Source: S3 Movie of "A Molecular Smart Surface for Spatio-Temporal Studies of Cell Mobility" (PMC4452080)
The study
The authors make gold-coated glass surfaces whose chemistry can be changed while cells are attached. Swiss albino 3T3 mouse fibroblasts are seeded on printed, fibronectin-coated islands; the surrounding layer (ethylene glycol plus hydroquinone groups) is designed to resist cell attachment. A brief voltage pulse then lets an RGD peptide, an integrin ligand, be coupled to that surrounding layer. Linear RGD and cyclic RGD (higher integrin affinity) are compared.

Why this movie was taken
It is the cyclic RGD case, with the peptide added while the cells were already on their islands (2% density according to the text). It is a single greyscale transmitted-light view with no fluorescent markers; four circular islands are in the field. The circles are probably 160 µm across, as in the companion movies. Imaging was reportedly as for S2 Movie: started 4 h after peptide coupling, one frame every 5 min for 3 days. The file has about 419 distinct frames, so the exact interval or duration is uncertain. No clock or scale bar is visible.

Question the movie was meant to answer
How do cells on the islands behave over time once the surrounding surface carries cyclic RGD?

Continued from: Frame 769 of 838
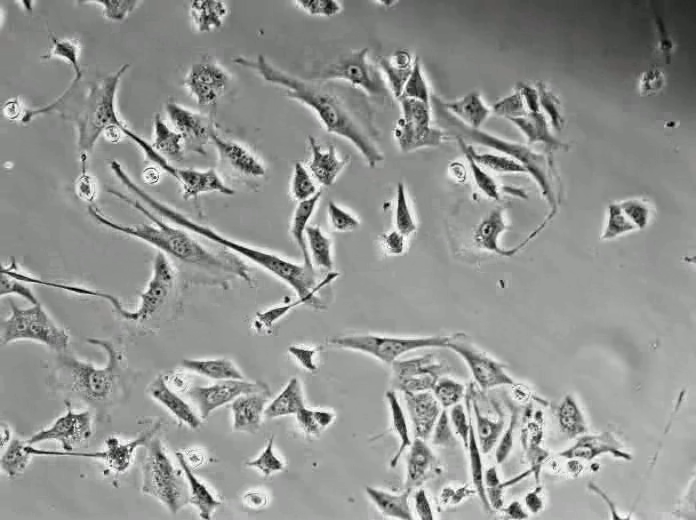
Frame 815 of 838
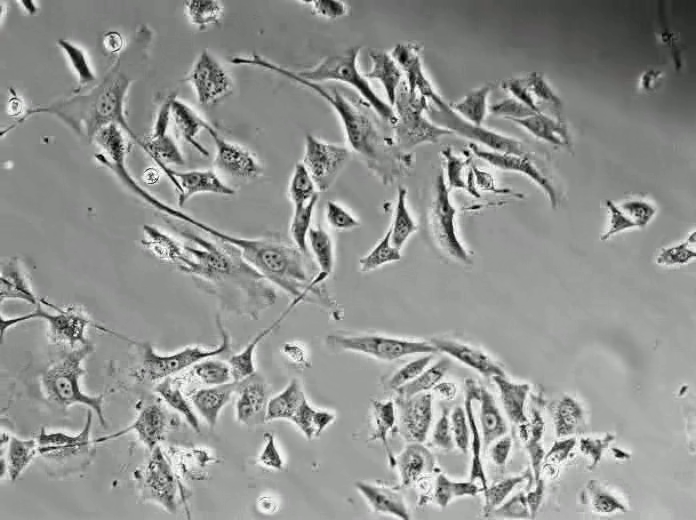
Crawling fibroblasts are now reconnecting the islands as well as leaving them. The crescent cell above the lower-left colony crawled down onto its rim, its left tail stretching thinner without breaking. The small forked cell from beneath the upper-left spindles also reached that colony and spread there, paying out a fine process still anchored at the spindle's end. Both suggest that new front adhesions form faster than rear anchors fail.

Beneath the upper-right colony, the opposite happened: the large cell's curved tail released early, its broad fan stayed briefly, then it narrowed into a crescent against its neighbours. Release did not send it outward, so the lamella there was temporary. The round cell beside it resolved into two dark bodies that began to spread, favouring division.

Other rounding has mixed outcomes. The round cell left of the upper-left colony apparently re-spread, as did the lower of the two small cells between the upper colonies. In contrast, the bright body behind the lower spindle became ragged and now lies against it, its fate unclear, and the far upper-right cell stays collapsed, probably dying.

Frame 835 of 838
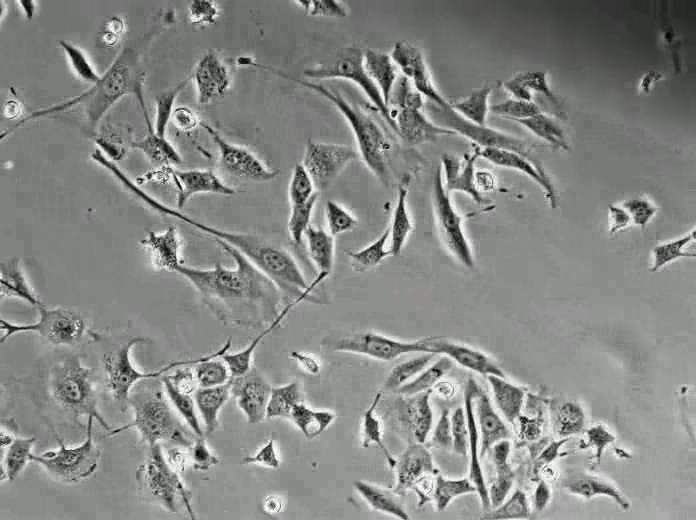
The former crescent cell has reversed along the lower-left rim. Its left tail vanished early, then the body moved left while its right side drew out into a long, thin process. Loss of that rear hold probably let the cell repolarise.

Other attachments still hold. The small forked cell's fibre remains stuck at the upper-left spindle's end, and one upper-right cell is thinning its long tail down to a dark, anchored tip. The shorter spindle beneath the upper-left colony keeps a broad, ruffled lamella outward over the RGD ground, while a smooth, concave edge opened behind it, probably under contractile tension. The ragged body joined to that spindle darkened into a compact, spiky cell, so it is probably alive.

Rounding continues late: a spindle inside the upper-left colony became a bright sphere, and a small forked cell below the upper-right one stays rounded, fates unknown. The second sphere of the upper-left pair, round for several intervals without dividing, broke into granules and is probably dead.

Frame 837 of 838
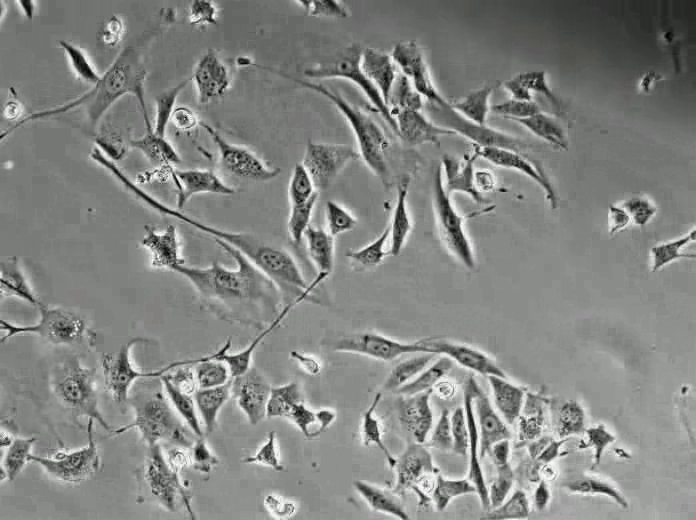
The fibroblasts mostly held their positions over this very short step, so their anchored processes are still bearing tension. The small forked cell's fibre still reaches the upper-left spindle, the former crescent keeps its long process along the lower-left rim, and the upper-right tail is still fixed at its dark tip.

The clearest change is in the cell in the open ground below the lower-left colony, which had stayed round for several intervals and now became an elongated, two-lobed body. An actomyosin ring pinching a mitotic cell in two could produce this within minutes. Vigorous blebbing of a dying cell could look similar, and only two re-spreading daughters would settle it.

As the movie ends, about half of the cell-covered area lies beyond the original circles, and the upper and lower-left colonies have lost their outlines, whereas the lower-right one remains compact. In the companion movie without ligand, cells stayed on their islands throughout. That contrast supports usable integrin grip on the coupled RGD, although that surface reportedly received no ligand-coupling treatment, so the chemical switch alone is not ruled out.

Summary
Fibroblasts crawl by gripping the ground through integrins, pushing out an actin-driven lamellipodium and pulling the rear free with myosin. At frame 1, cells sat on four islands with about 2% of the cell-covered area outside their circles. By frame 107 (about 4 h at 5 min per distinct frame, or 9 h if the file spans 3 days) this was about 40%, as cells crossed edges, detached as singles and entered from outside the field. Islands loosened through frame 213, while some escapees returned. Division began at once (frames 3–15) and peaked around frames 230–410 (about 10–17 h or 20–35 h), on islands and in open ground, where daughters re-spread. From about frame 535, long tails held, snapped or recoiled, so crawling became a contest between front grip and rear anchorage. From about frame 560, many cells stayed round far longer, then divided, re-spread or broke up. By frame 837 (about 35 h or 72 h), about half of the cell-covered area lay outside the circles, and the upper and lower-left islands had lost their outlines. The lower-right colony stayed most cohesive but had also spread beyond its circle.

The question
The movie answers the descriptive question clearly. Cells leave their islands and spread, crawl and divide on the surrounding surface. Frames 1 and 107 show the onset, frames 297–409 show division and re-spreading outside, and frames 559–837 show sustained occupation. Escape is uneven and reversible, with no steady outward front: cells rejoin islands, and the lower-right colony leaks late.

The causal answer is supported by the companion movies. Without ligand, cells on well-filled islands stayed put throughout (3–11% of the cell-covered area outside, mostly at the rims), so crowding alone does not cause escape. On linear RGD, cells also left (about 27% outside by frame 107, 42% by frame 289). Secreted matrix, the chemical switch itself and cells from outside the field remain partial alternatives. The linear and cyclic movies started with different cell densities, so they cannot isolate affinity, and the uncertain interval prevents reliable speeds.

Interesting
1. Rear anchors often outlast advance. The forked cell's taut fibre held from frame 557 until its front failed by frame 639, and other tails released abruptly. High-affinity ligand may slow rear detachment; the tails are certain, this cause is a guess. Compare cyclic and linear RGD at matched ligand and cell densities with fluorescent paxillin and traction force microscopy, with and without ROCK inhibition.

2. Rounding lengthened late. In divisions followed closely up to frame 409, cells stayed round for about 6–16 frames before cleaving (at most about 0.7 h or 1.4 h). Later, some still took about 14–30 frames, but others stayed round for 40–130. The cell below the lower-left colony took about 80 (3.4 h or 7 h) before re-spreading, possibly as two; one at the upper left never divided and broke up. Strong light can prolong mitosis in fluorescence imaging (PMC10620154), and partial loss of adhesion can round interphase cells (PMC10165398); ageing medium could also contribute. The lengthening is clear, its cause is not. Use a histone reporter, a caspase reporter, low-light controls and fresh medium.

3. Division is not always clean. One cell cleaved into two spheres and then flattened as apparently one (frames 167–211), and another pair separated fully only about 160 frames after cleaving (frames 397–557). Weak grip or contact may delay or reverse final separation. Count nuclei and image a midbody marker on surfaces of different RGD density.

4. Escapees return and settle beside neighbours, and late cells link islands (frames 213, 409, 815). Return is clear, but attraction is unproven because random wandering could suffice. Offer cell-free fibronectin islands, block N-cadherin, and compare tracks with a random-walk model.

